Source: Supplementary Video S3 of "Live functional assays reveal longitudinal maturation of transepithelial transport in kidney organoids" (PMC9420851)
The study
The authors grow kidney organoids from human pluripotent stem cells (H9 embryonic or BJFF.6 induced), let them attach to Geltrex-coated culture plates or chamber slides, and use live confocal imaging to follow how tubules handle a fluorescent compound added to the medium.

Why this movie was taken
It compares proximal tubules of day 30-35 organoids under three conditions, side by side: (A) control; (B) MDR1i, the MDR1 inhibitor PSC-833; (C) OCT2i, the OCT2 inhibitor tetrapentylammonium. Inhibitors were given for 1 h before imaging. Green is rhodamine 123 (Rh123, 10 µM), a fluorescent organic cation added to the medium at time 0. Red is fluorescent wheat germ agglutinin (WGA), a lectin used to find tubular structures in live tissue. Images were taken about every 2 min; the printed clocks, read as h:min, start at 00:00 and end at 00:28 (A), 00:22 (B) and 00:20 (C). The panels show different organoids; scale bar values are not legible.

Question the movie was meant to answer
Where does the green signal lie over time in and around the tubules, and does this differ between the three conditions?

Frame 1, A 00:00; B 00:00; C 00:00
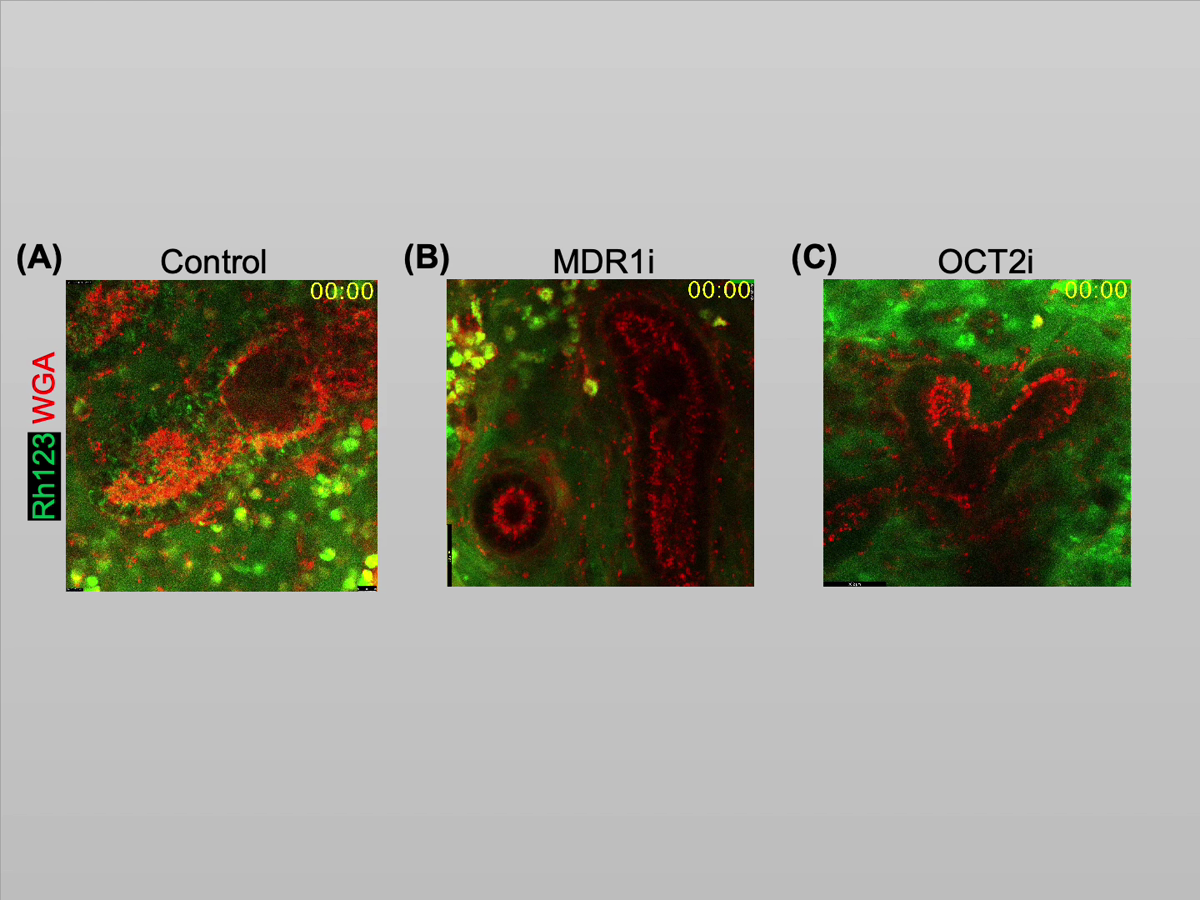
Proximal tubule epithelium secretes organic cations in two steps, and this experiment blocks one or the other. In native kidney, OCT2 on the basolateral membrane lets cations enter down the electrical gradient, and MDR1 on the apical membrane uses ATP to pump its substrates into the lumen. Rh123 is an MDR1 substrate and is reported to be carried by OCT1 and OCT2 (PMC3314654). If organoid tubules do the same, control lumens should gain Rh123. PSC-833 should hold it inside the cells, and tetrapentylammonium should limit its entry. Rh123 also collects in energized mitochondria, so retention within cells will not report transporters alone.

The tubules do not start equal. In the MDR1i organoid, the cross-cut tubule shows its polarity clearly: WGA marks a punctate ring around the lumen, probably apical glycoproteins and subapical vesicles, while the cell bodies outside it and the lumen within are nearly free of Rh123. The OCT2i tubule's branches are also dim, although the surrounding stroma is already bright. The control epithelium, by contrast, already holds faint, thread-like Rh123 structures beside and within its WGA-rich zone, and only its rounded space is dark.

Signal in the stroma suggests that dye has already reached the tissue, with some autofluorescence possible. The intensely labelled round cells outside the tubules are possibly dying cells. Each tubule is best judged against its own baseline.

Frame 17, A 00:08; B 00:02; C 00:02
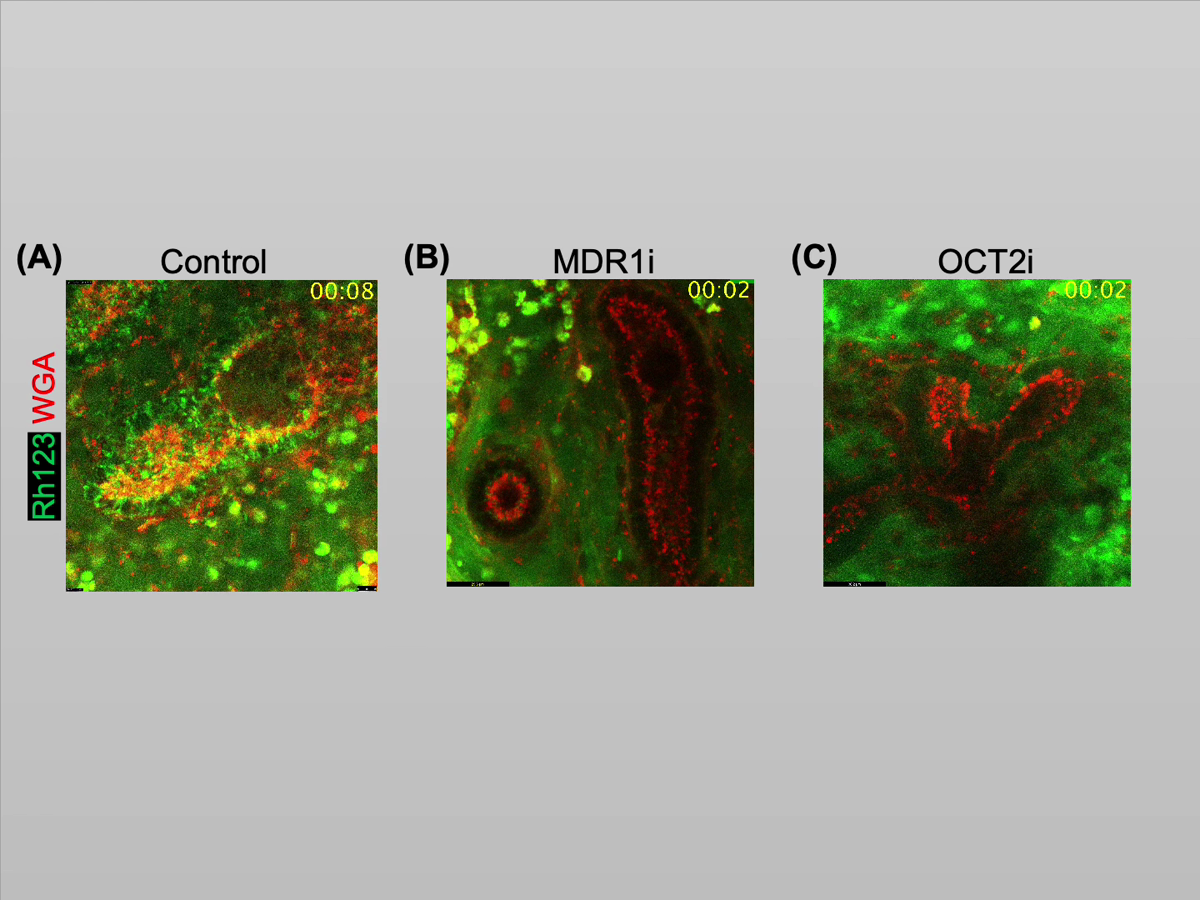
Control tubule cells are taking up Rh123 within 8 minutes, and the dye is also appearing on the apical side. Short, thread-like Rh123 structures brighten progressively in the epithelium bordering the elongated WGA-rich zone and the rounded space. They are probably mitochondria, which proximal tubule cells carry in abundance. If so, the dye has crossed the plasma membrane and is being concentrated by mitochondrial potential, though the route of entry, OCT2 or otherwise, is not shown. Rh123 signal within the WGA-rich zone roughly doubles, which fits delivery to the apical surface or a narrow lumen, but dye in the subapical cytoplasm would look similar. The rounded space also doubles its Rh123 signal, as a mostly smooth haze, while the stroma hardly changes. It remains dimmer than the cells, yet this is a first hint that dye is entering the lumen.

The inhibited organoids have had only 2 minutes. In MDR1i, the stroma brightens and the tubule cells stay nearly dark, with only a trace of Rh123 around the apical ring of the cross-cut tubule. OCT2i tubules gain a weak, diffuse signal without spots, beside much brighter stroma. Unequal times rule out attributing the difference between control and inhibitors yet.

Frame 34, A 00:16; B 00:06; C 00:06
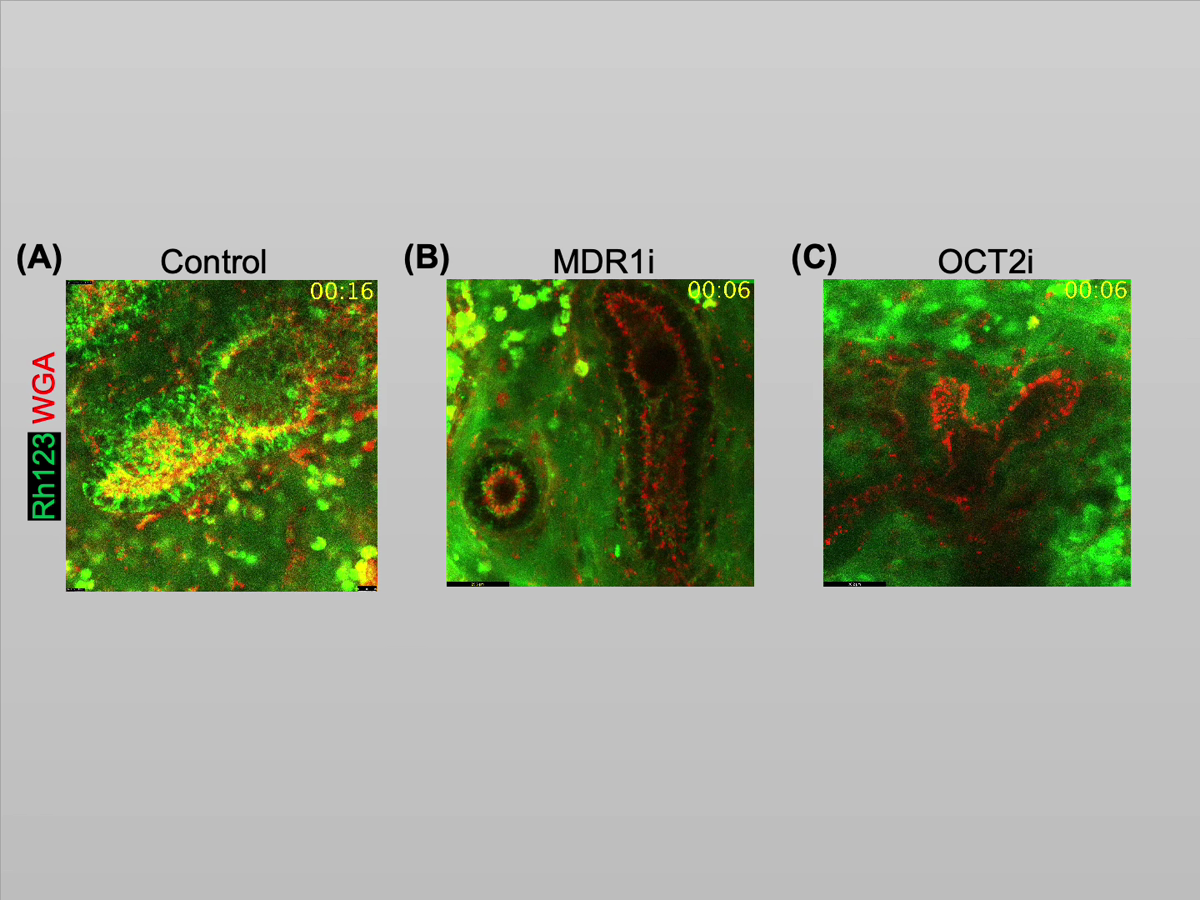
Tubule cells in the MDR1i organoid are now clearly taking up Rh123, while those in the OCT2i organoid gain only a diffuse signal. Between 2 and 6 minutes the Rh123 signal over the apical WGA band of the cross-cut tubule rises about two-and-a-half-fold and resolves into small spots, with a few weaker spots at the cells' basal edge and fainter ones along the long tubule. The lumen at the centre of the ring carries only about a fifth of the ring's signal, so most dye is probably inside the cells, perhaps in mitochondria concentrated on the apical side. That fits entry with export blocked, but it is too early to call it retention, since uptake may simply not have reached the lumen yet.

At the same 6 minutes, OCT2i tubules show no spots and remain dimmer than the stroma. This is the first time-matched contrast, and it fits reduced basolateral entry, although different organoids and tubule maturity could contribute.

Control cells keep loading: by 16 minutes their thread-like structures stand out more, and Rh123 overlaps WGA more strongly in the elongated zone. The rounded space gains more than half again on its 8-minute signal, against little change in the stroma. Some of it is still smooth, as secreted dye in fluid would be, but grains and short threads now appear in it too, so part may be epithelium grazed by the optical section.

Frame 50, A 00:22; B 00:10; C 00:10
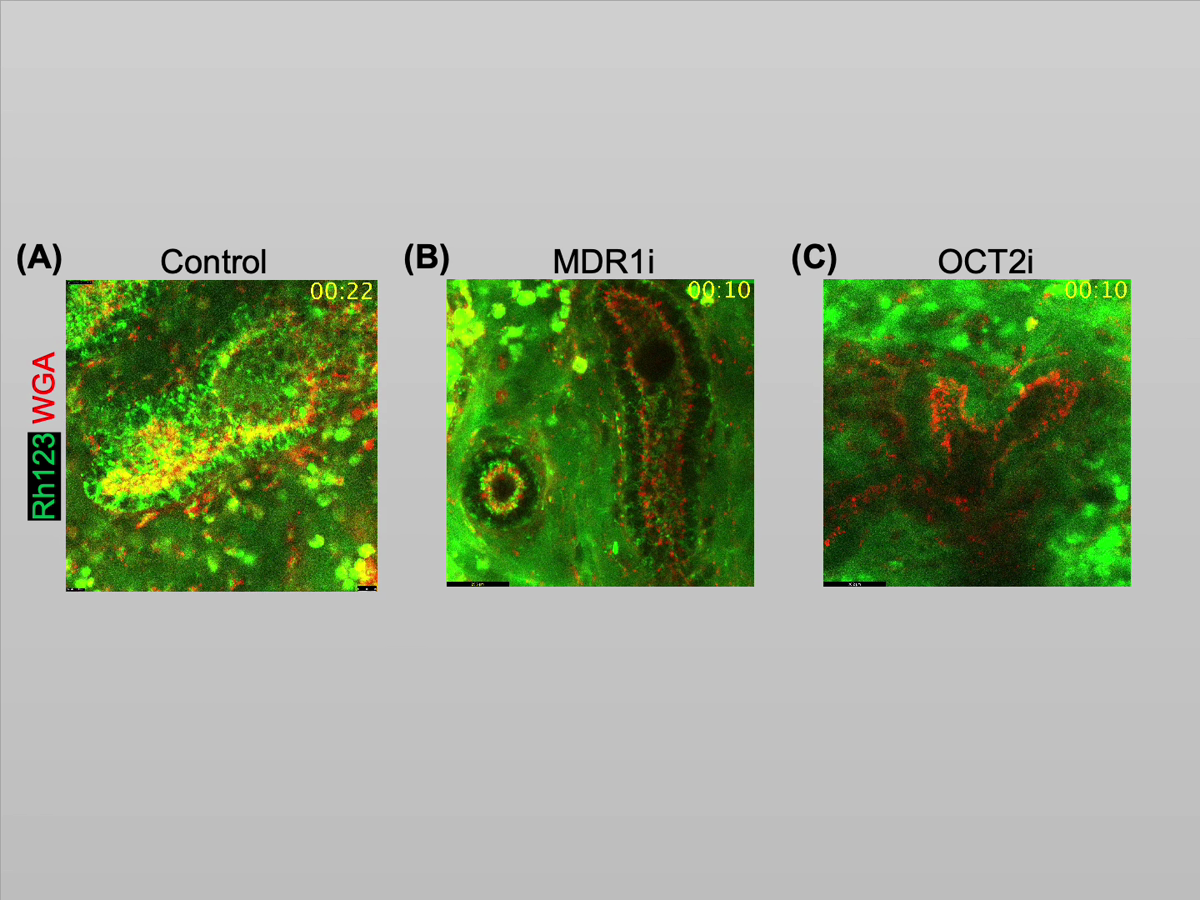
Tubule cells under MDR1 inhibition keep accumulating Rh123, most strongly on their apical side, without passing much of it into the lumen. Between 6 and 10 minutes the spots outside and among the WGA puncta of the cross-cut tubule brighten into a nearly complete ring, while the lumen centre still carries only about a fifth of the ring's signal. Discrete spots also strengthen at the basal edge of these cells and along the outer edge of the long tubule. The band between the two stays dark and is probably largely nuclei, so dye-loaded mitochondria or vesicles lie on both sides of them, with more signal apically. This strengthens the case for blocked export, although without washout, retention cannot be separated from continuing uptake.

OCT2i tubule cells brighten diffusely but show no comparable spots by 10 minutes. That makes the contrast with MDR1i firmer and fits reduced entry.

Control cells go on loading between 16 and 22 minutes. Rh123 over the elongated WGA-rich zone is becoming too bright for the display to show its full gain. The rounded space gains about another third, with no sign of slowing, and thread-like structures and small dark, nucleus-like gaps now show within its haze. It therefore probably contains both luminal dye and overlying epithelium.

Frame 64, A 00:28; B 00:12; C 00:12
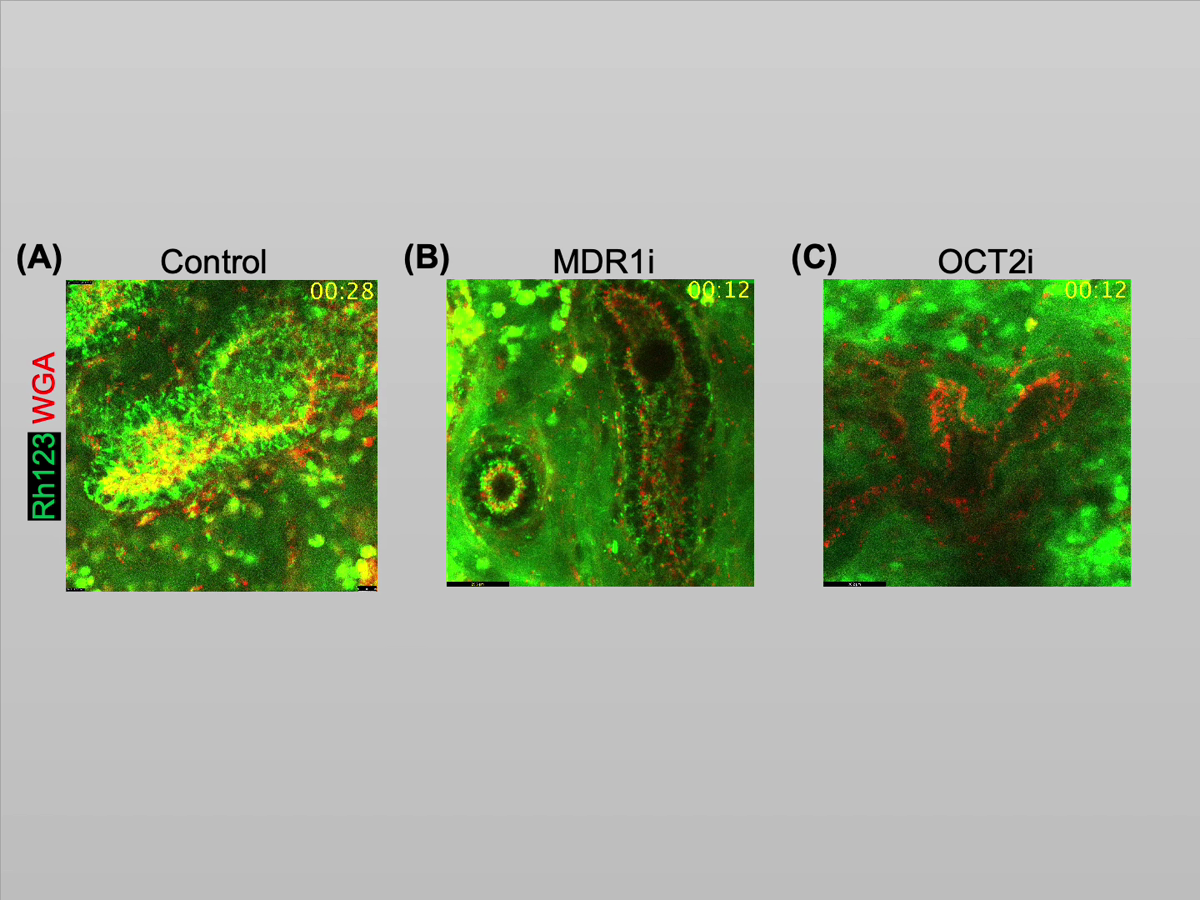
Control tubule cells end their 28-minute record still gaining Rh123. Thread-like structures in the epithelium brighten by about a tenth over the last 6 minutes, slower than at the start, so uptake may be approaching a balance with mitochondrial storage and apical export. The WGA-rich zone looks steady, but much of it is at the display's ceiling, so no plateau can be read there. The rounded space, which is not at the ceiling, still rises by about a quarter and ends more than five times brighter than it began, while the stroma has hardly changed. Dye is thus still arriving on the apical side. Because threads and dark, nucleus-like gaps lie within the haze, I cannot assign it all to luminal fluid: the optical section probably also grazes epithelium. Apical delivery is supported, but secretion into fluid is not proven.

MDR1i cells are still loading: by 12 minutes the apical ring of the cross-cut tubule is brighter and fuller, basal-edge spots are more distinct, and more line the long tubule. The cross-cut lumen holds about a fifth of the ring's signal. This continues to fit entry without effective export.

OCT2i tubule cells still show no clear punctate loading despite dye-rich stroma, although their diffuse signal has more than doubled since the start. That is consistent with reduced entry, though poor dye access or immature tubules could also contribute.

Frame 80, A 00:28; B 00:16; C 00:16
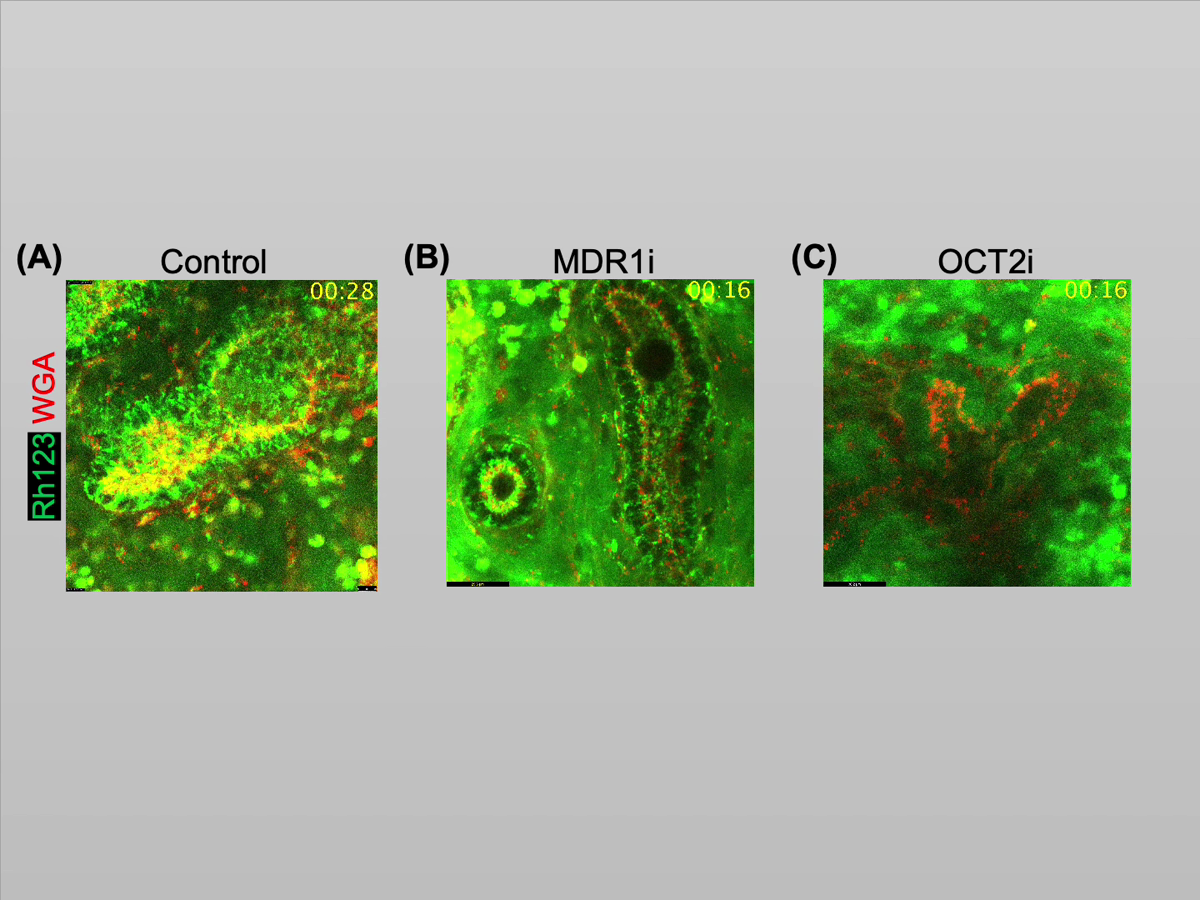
MDR1i tubule cells are now filling with Rh123 through their depth. Between 12 and 16 minutes the ring around the cross-cut lumen brightens and thickens toward its display limit, the spots already present along the cells' basal edge strengthen, and new rods stand out between the dark, rounded areas in the middle of the cells. Those areas are probably nuclei, with dye-loaded mitochondria packed around them. Loading is therefore not confined to the apical side, although it remains strongest there. The cross-cut lumen brightens only in step with its ring, at about a fifth of the ring's signal, which could be out-of-focus light as easily as dye in fluid. A comparatively dark lumen is what blocked apical export predicts, although mitochondrial trapping could also hold dye inside.

OCT2i cells still lack clear punctate loading at 16 minutes, but a diffuse Rh123 signal keeps rising slowly in their cytoplasm, along the WGA-marked branches and in the space within. Part of this may be haze from bright stroma. Entry therefore looks reduced, but not abolished.

Control had also loaded its cells by 16 minutes, so intracellular signal alone does not show MDR1 block. The control record is finished and adds nothing new.

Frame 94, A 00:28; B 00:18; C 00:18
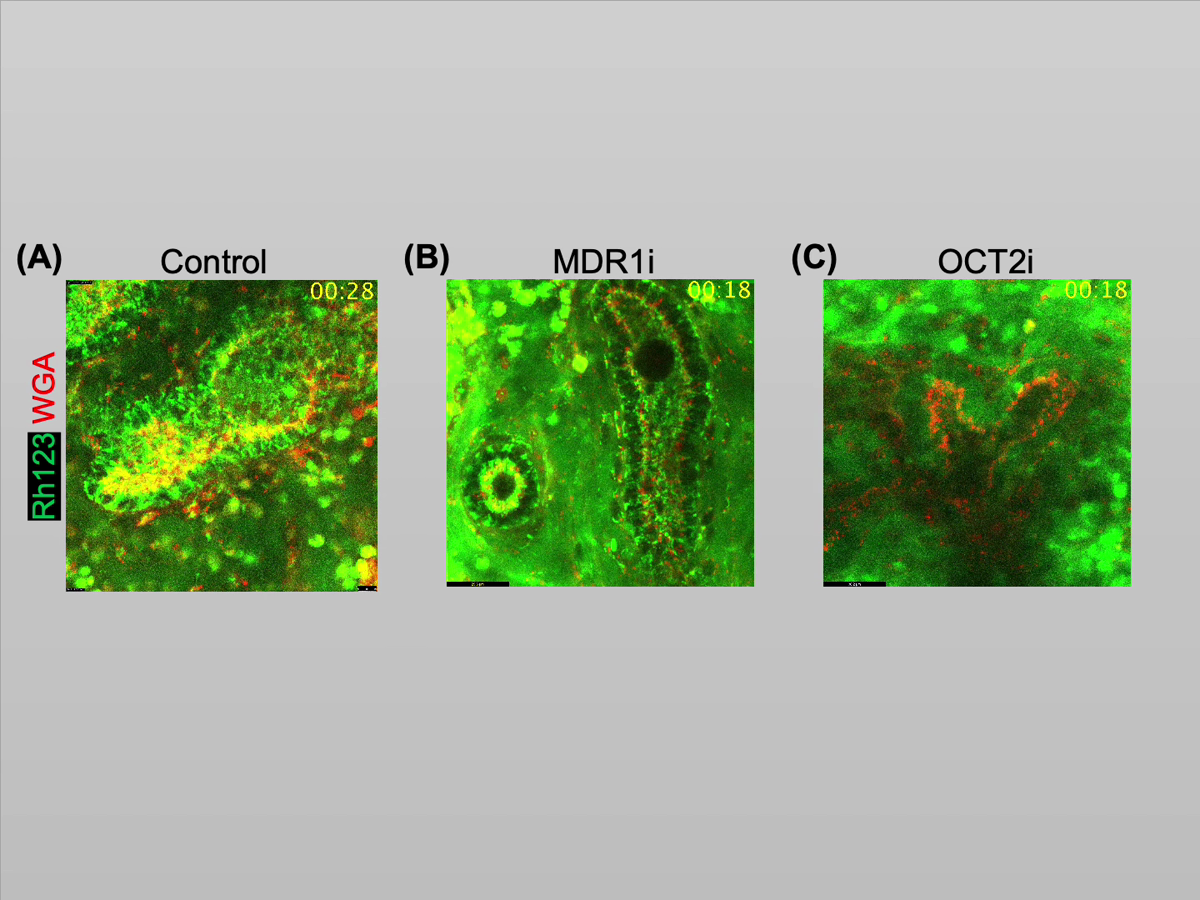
MDR1i tubule cells continue to load Rh123, but this 2-minute step is small and extends the existing pattern. The ring around the cross-cut lumen is slightly brighter and fuller, and short rods and spots stand out a little more along the long tubule, including between the dark, probable nuclei and at the basal edge. Elongated structures on both sides of the nuclei fit dye collecting in mitochondria throughout the cell. Because the increase continues at 18 minutes, entry and mitochondrial trapping probably still exceed loss. The cross-cut lumen stays dark, consistent with blocked export, although this tubule's secretion without inhibitor is unknown.

OCT2i cells do not visibly change: their WGA-marked branches still lack the bright rods seen in MDR1i at the same time, despite dye in the stroma. A simple 2-minute delay in uptake now looks unlikely, leaving reduced entry as the favoured explanation, with organoid differences still possible.

